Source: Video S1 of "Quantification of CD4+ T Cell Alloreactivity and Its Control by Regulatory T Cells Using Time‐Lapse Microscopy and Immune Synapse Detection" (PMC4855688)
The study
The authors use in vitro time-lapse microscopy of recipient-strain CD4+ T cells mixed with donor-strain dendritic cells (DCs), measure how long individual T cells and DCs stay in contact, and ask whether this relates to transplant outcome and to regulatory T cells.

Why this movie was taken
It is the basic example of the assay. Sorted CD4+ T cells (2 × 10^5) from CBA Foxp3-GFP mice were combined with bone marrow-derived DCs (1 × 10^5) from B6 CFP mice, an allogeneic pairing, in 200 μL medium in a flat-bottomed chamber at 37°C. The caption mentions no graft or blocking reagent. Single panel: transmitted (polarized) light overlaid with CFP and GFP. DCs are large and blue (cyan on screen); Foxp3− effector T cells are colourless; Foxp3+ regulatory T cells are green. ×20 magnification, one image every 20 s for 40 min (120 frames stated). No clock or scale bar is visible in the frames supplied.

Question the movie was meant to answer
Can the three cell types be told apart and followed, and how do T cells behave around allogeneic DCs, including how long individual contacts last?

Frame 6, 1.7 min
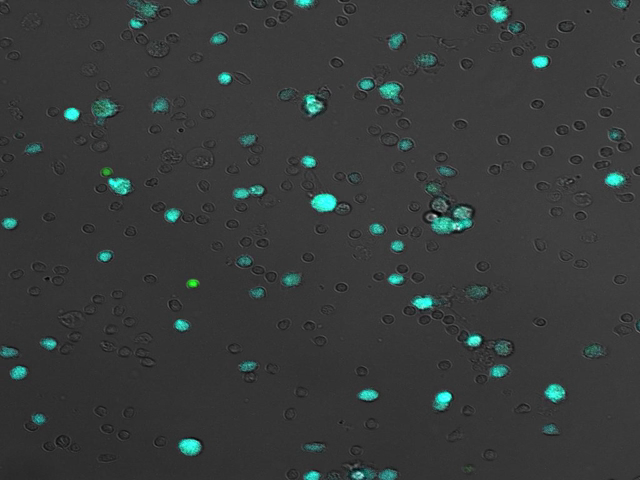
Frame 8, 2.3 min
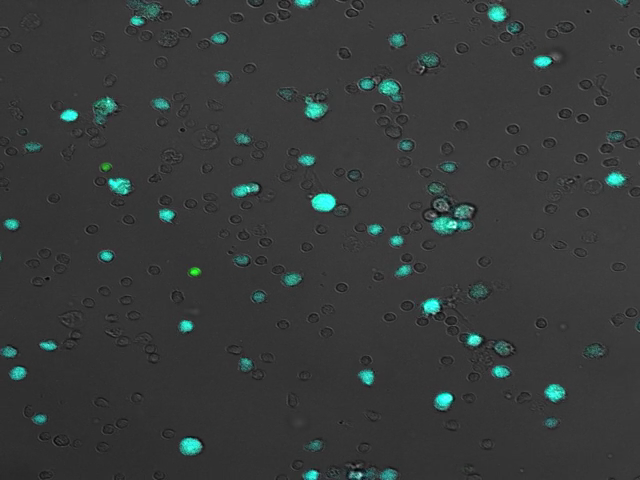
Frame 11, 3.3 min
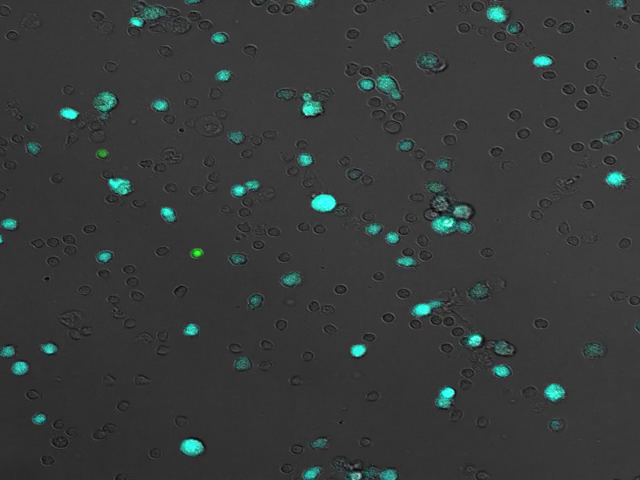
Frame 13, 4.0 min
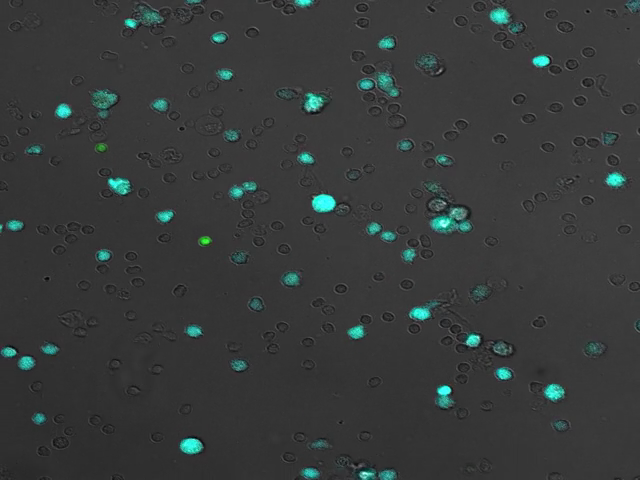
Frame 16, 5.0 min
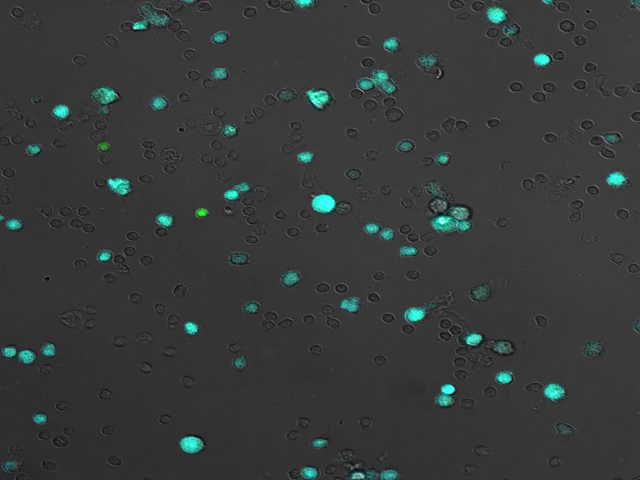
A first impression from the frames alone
One unlabelled T-cell-sized cell sits in the loop above the large DC for nearly the whole movie. Seen: from about 1.7 min, every close-up I compared has a small round unlabelled cell at the same spot beside or inside the faint loop, while neighbouring T cells arrive and drift on. If it is one cell, this is the longest unlabelled-cell retention in the movie, longer than the group by the strand-associated DC. It appears held at the thin structure rather than at a DC cell body. Inference: a DC membrane sheet or process may present ICAM-1 or MHC to the T cell, or the loop may simply trap it out of the flow. The notes do not describe this cell. Contact scoring based on the CFP body would miss it.

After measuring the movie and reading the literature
Two cells in turn occupy one loop-side spot
The spot beside a thin loop near a large dendritic cell is held by two unlabelled cells in turn, not one: the first is replaced after about 7 minutes and the second stays at least 31 minutes, which is no longer than several unlabelled cells stay still on chamber floor away from dendritic cells.

What cannot be tested comes first: the movie has no membrane label, signalling reporter, blockade or flow-free control, so the cause of the retention stays open. The claim that one cell is kept failed.

The first reader saw an unlabelled cell beside a faint loop above the large central dendritic cell (DC). The loop is real and fixed for the 40 minutes, and a colourless cell of T-cell size sits there from the first frame. But the frames between the stills show two cells. Cell A stays for 22 frames. Cell B arrives from below left, touches A, A moves off to the left and B takes the place. A was there at least 7 minutes, B at least 31. This is the refutation the first reader named.

Nor is it the longest retention. Five of five stationary cells away from bright CFP in the same movie stay 28-40 minutes, one of them beside a speck, and three in Video S2 stay 28.7-32 minutes. Every one of 153 tracks with net travel over 20 px goes up the image, so a still cell is attached to something, but not necessarily to a DC.

Does the loop hold the cell? Two cells at one spot suggest it, and at the single comparison site where a newcomer met a departing resident, the newcomer was not kept. Against this, floor cells arrest just as long, and one of them was also pushed aside and came back, as B did. By eye the loop's left leg seemed to bend after the departing A, but measurement could not separate the leg from A's edge, and the leg did not move when B shifted. I therefore put a weak hold at the loop (45%) about level with chance arrest on the floor (43%). Antigen recognition on a DC process (12%) has no direct support: no CFP is seen along the loop.

The source paper scores T-DC contact times and excludes T cells caught passively in DC clusters. Its plots hold many contacts at the 2400 s limit, one under CD4 blockade. Whether this cell was scored is unknown. Thin DC processes that tether CD4 T cells are published for HIV-infected DCs (PMC3369929). What is left is one exchange at one thread, useful mainly as a caution: an occupied position in sparse stills is not a retained cell.

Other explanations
1) Ordinary arrest on the chamber floor beside the loop, about 43%. For: all 5 comparison cells and 3 in S2. Against: two cells in succession at one spot, which is a single coincidence.
2) Antigen- or ICAM-1-dependent contact with a DC process, about 12%. For: allogeneic pairing; the loop reaches towards a CFP+ DC. Against: no CFP found along the loop (display scaling and compression could hide it); no blockade or signalling data.
3) One cell throughout: excluded by the two separately visible cells at f18-27.
Pure net-like trapping is one form of the best explanation; against it, the cell lies below the apex and is displaced sideways.

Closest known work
PMC4855688 (opened): same movie and assay; long T-DC contacts and passive holding are stated; this cell, loop and exchange not found there. PMC3369929 (opened, passages): filopodia of HIV-infected human DCs contact and tether CD4 T cells and draw them closer; uninfected DCs lengthen filopodia when T cells are added. Same: T cell beside a thin process away from a DC body. Differs: moving filopodia with signal versus a static hairpin of unknown origin. Abstracts only: PMC9786993 (retraction fibres), PMC8230032 (neutrophil tethers). Left as new: one exchange of cells at one thread, mechanism unknown; not found in six title-and-abstract searches.

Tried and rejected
A free template tracker silently jumped from A to B; a centroid tracker was captured by the bright DC for A and B; a ring filter with DC pixels masked replaced them. Even that is unreliable for A: started at f1 it gives y up to 192 in defocused early frames and backward from f26 it jumps onto B below f23, so A's position rests on frame-by-frame viewing. A claim that the two resting positions match to 2 px was dropped for this reason. Automated dwell broke the target into pieces (12 min). Leg displacement could not be shown. No CFP found along the loop. The granular cell at (340,207) is a different object.

